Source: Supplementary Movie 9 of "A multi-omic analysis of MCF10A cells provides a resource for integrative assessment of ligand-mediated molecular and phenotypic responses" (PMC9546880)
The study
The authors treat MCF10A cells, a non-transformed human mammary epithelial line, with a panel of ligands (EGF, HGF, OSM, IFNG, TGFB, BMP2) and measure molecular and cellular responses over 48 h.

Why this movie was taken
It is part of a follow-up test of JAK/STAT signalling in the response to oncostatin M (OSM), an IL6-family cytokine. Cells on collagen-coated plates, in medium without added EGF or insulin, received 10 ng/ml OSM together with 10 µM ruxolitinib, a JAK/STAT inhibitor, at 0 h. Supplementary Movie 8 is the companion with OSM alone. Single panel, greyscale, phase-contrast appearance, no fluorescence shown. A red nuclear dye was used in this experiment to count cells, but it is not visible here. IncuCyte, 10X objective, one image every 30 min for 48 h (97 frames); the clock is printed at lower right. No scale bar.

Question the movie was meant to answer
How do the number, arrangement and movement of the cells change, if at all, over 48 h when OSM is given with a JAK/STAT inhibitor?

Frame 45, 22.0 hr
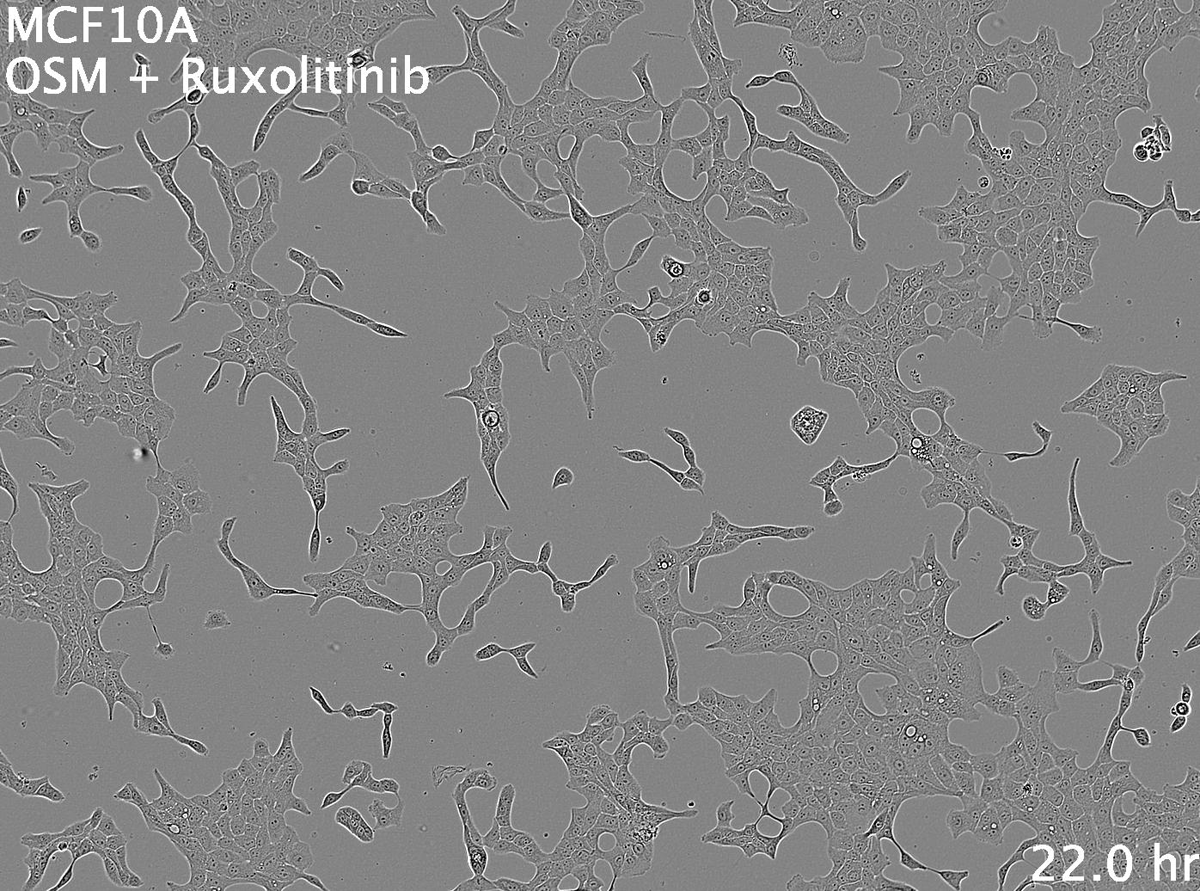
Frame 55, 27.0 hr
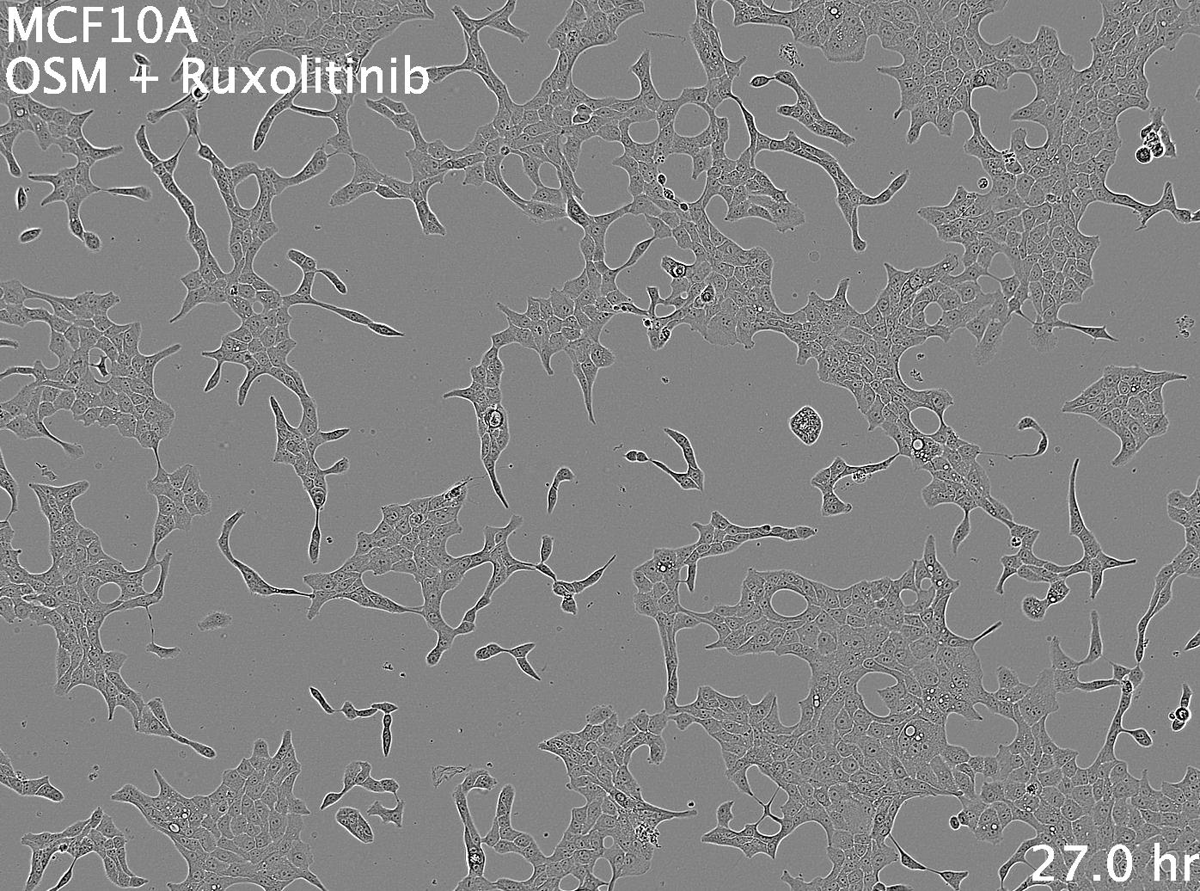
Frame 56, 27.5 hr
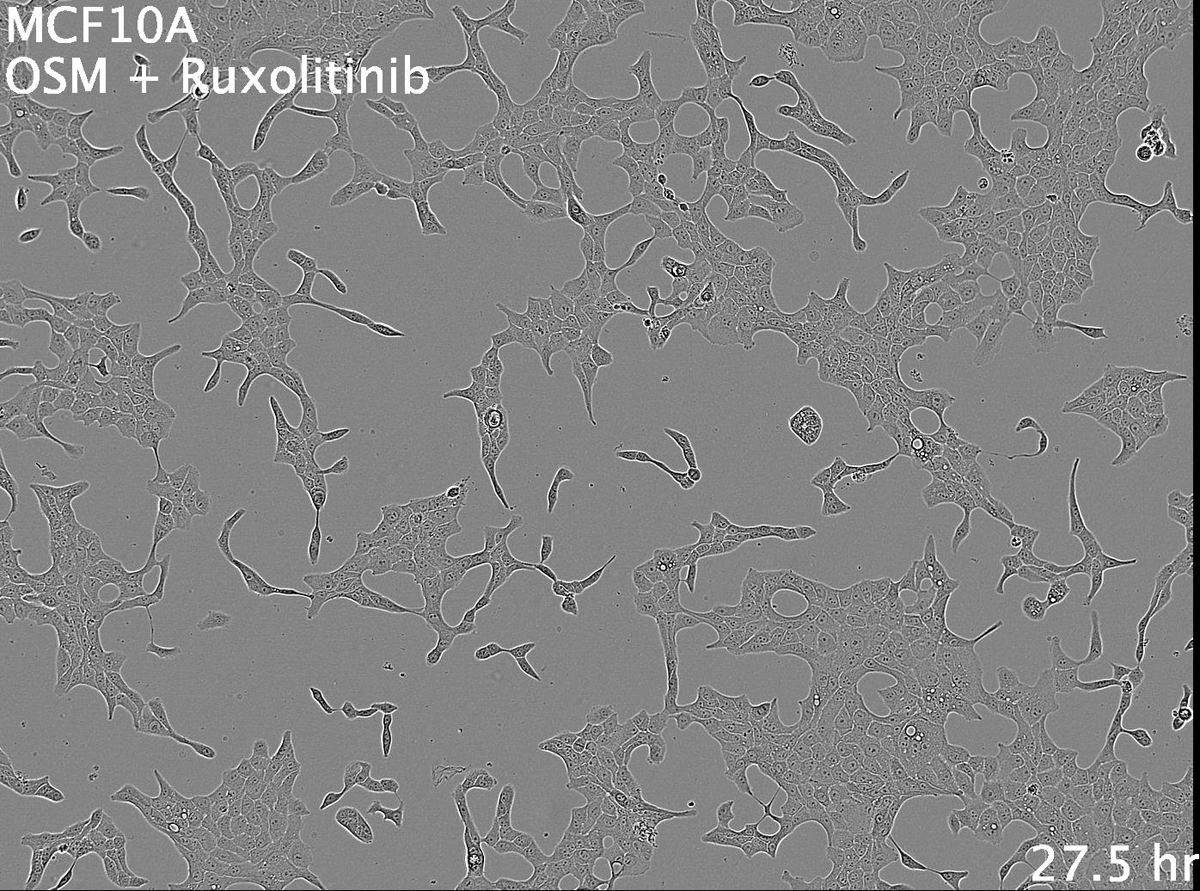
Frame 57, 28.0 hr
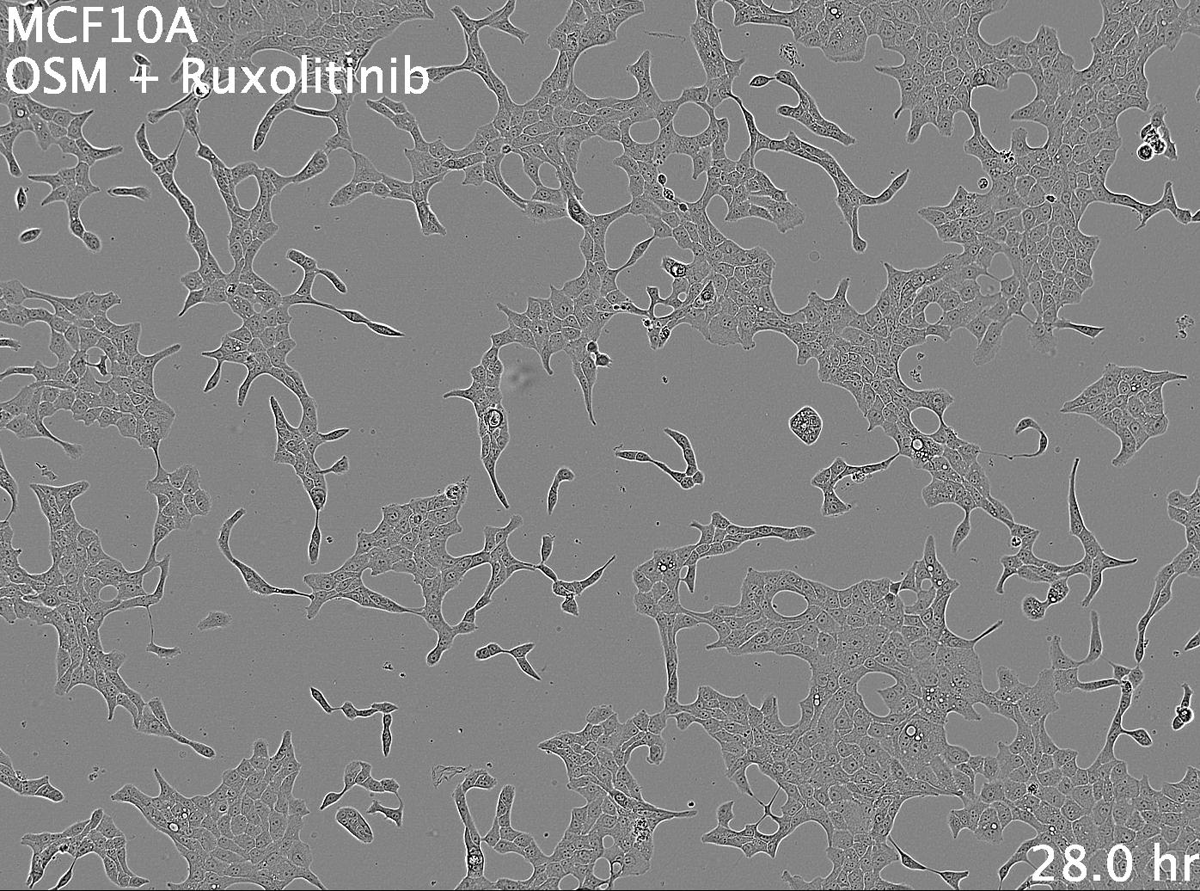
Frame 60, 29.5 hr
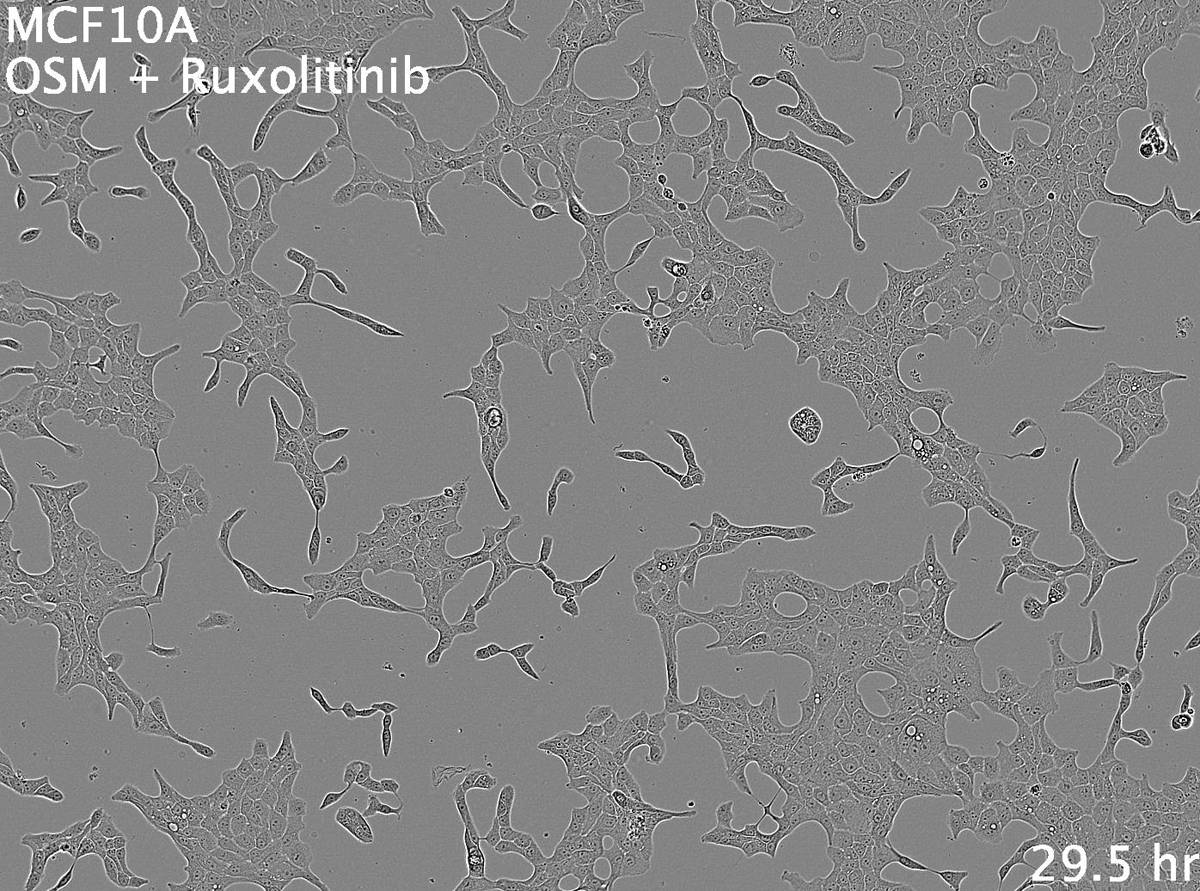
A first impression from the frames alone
Cells with few or no neighbours stall too, so junctional restraint cannot be the whole reason movement stops. Seen: after about 18-20 h the large sheets hold still, and so do isolated spindles, the long diagonal spindle near the upper-left colony and the small group in the lower-left open space. They stay beside bare collagen, in nearly the same places and shapes, to 48 h. Established: MCF10A motility normally depends strongly on growth-factor signalling. Inference: my notes explained the stillness as traction balanced by cell-cell junctions. That cannot apply to cells with free edges all round. A cell-intrinsic or medium-wide loss of protrusive drive, or over-mature adhesion, fits better. JAK inhibition, used-up self-made ligands and drug toxicity all remain possible.

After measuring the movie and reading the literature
Most small free groups stop; one lone cell crawls
When oncostatin M signalling is blocked, most small groups of breast epithelial cells stop moving by about 18 hours just as the large sheets do, which is how these cells behave without added growth factor, but at least one truly lone cell kept crawling to 48 hours.

MCF10A cells need added growth factor to move. The first reader saw that, with OSM and ruxolitinib, cells with few neighbours stop as the large sheets do, and argued that junctions cannot be the whole cause. This is right for most small groups and wrong for at least one lone cell.

Of 9 countable free cell objects at 24 h, 8 stayed in place to 48 h. Pooled patches agree: moved or lost over 2 h fell from 67% early to 13% at 18-30 h and 6% later, against 78%, 5% and 3% at sheet edges. Free cells in OSM, HGF and IFNG+EGF moved about 10-12 px over 12 h by the same measure, so it can see movement.

The exception matters. In the lower-left open space that the reader named, a spread cell lost its partner after frame 44, then kept extending, shedding tails and turning, and ended about 60 px away. A tethered cell beside it also kept changing shape. Only three healthy single cells could be judged, two still and one moving. The smallest objects also moved more than small groups or edges at 10-30 h. The long diagonal spindle is not isolated at all. So neighbour number is not settled by this movie, and a partial junctional brake remains possible.

The best guide to cause is PBS. There, 10 of 10 cell objects, 7 of them spread, stayed in place from 24 to 48 h without drug or sheets, with a 12 h shift like that here (1.1 against 1.0 px). Fig. 7d shows cell number levelling off at about 15-20 h in PBS, PBS+ruxolitinib and OSM+ruxolitinib alike. I infer that blocking JAK mostly returns cells to the unstimulated state. Not seen: why movement fades at that time, over-mature adhesion, rescue by EGF or wash-out. Toxicity is unlikely as the main cause, though late rounding occurs. The PBS movie is sparser, from another instrument, and its cells moved less at the start.

Little is new. The source says ruxolitinib inhibits migration and plots PBS cells that barely move. An older paper states that MCF-10A cells are non-motile without growth factors (PMC1524963). What is left is a count of nine objects in one field, with one exception. Interest is low.

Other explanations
1. Junctional restraint alone: about 7%. Against: 2 of 3 healthy single cells are still, and lone PBS cells stop without sheets. For: the one clear late mover is a cell that had just lost its neighbour. As a partial contribution it is not excluded.
2. Direct ruxolitinib toxicity or off-target block as main cause: about 8%. Against: PBS cells stop without drug, and growth with and without drug is similar in PBS. For: some cells round up or die late, and drug arms sit slightly lower with an early lag.
3. Loss of self-made ligands or serum factors: not excluded; a version of the best explanation that would set its timing.
4. Over-mature adhesion: about 5%, untested in phase contrast.
5. Image artefact: under 2%.
Remaining few per cent: mixtures or causes not considered.

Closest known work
Nearest: PMC1524963 (opened). States that MCF-10A cells 'display a non-motile phenotype in the absence of growth factors'; control cells do not migrate without EGF. Differs: transwell, no OSM or JAK inhibitor, no neighbour comparison.
PMC9546880, the source (opened): PBS single-cell tracks and OSM+ruxolitinib. Differs: no split by neighbours.
PMC12496203 (opened): same line and medium; EGF strongly and OSM modestly raise motility above PBS. Differs: 24 h, no ruxolitinib in the passages read.
PMC12485869 (opened): OSM-driven collective migration. No ruxolitinib or isolated-cell analysis in the passages returned.
Left as new: only the small count (8 of 9 free objects still, 1 moving) under OSM+ruxolitinib in one movie.

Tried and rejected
My first draft called the interpretation supported without an object count; counting found a lone cell that keeps crawling, so the claim was narrowed. The diagonal spindle was dropped as an example. A first mask failed on PBS and was replaced. Slowing against neighbour number gave no usable trend: early on free groups were already less mobile than sheet interiors, while at 10-18 h the smallest class still moved more (0.58 of 12 patches) than small groups (0.09 of 53) or sheet edges (0.22 of 386), and at 18-30 h 0.19 against 0.01 and 0.05. This goes against equal stopping but is confounded by few objects, debris and the one mover. One PBS match of 15.6 px is a false match by eye; the cell is in place.

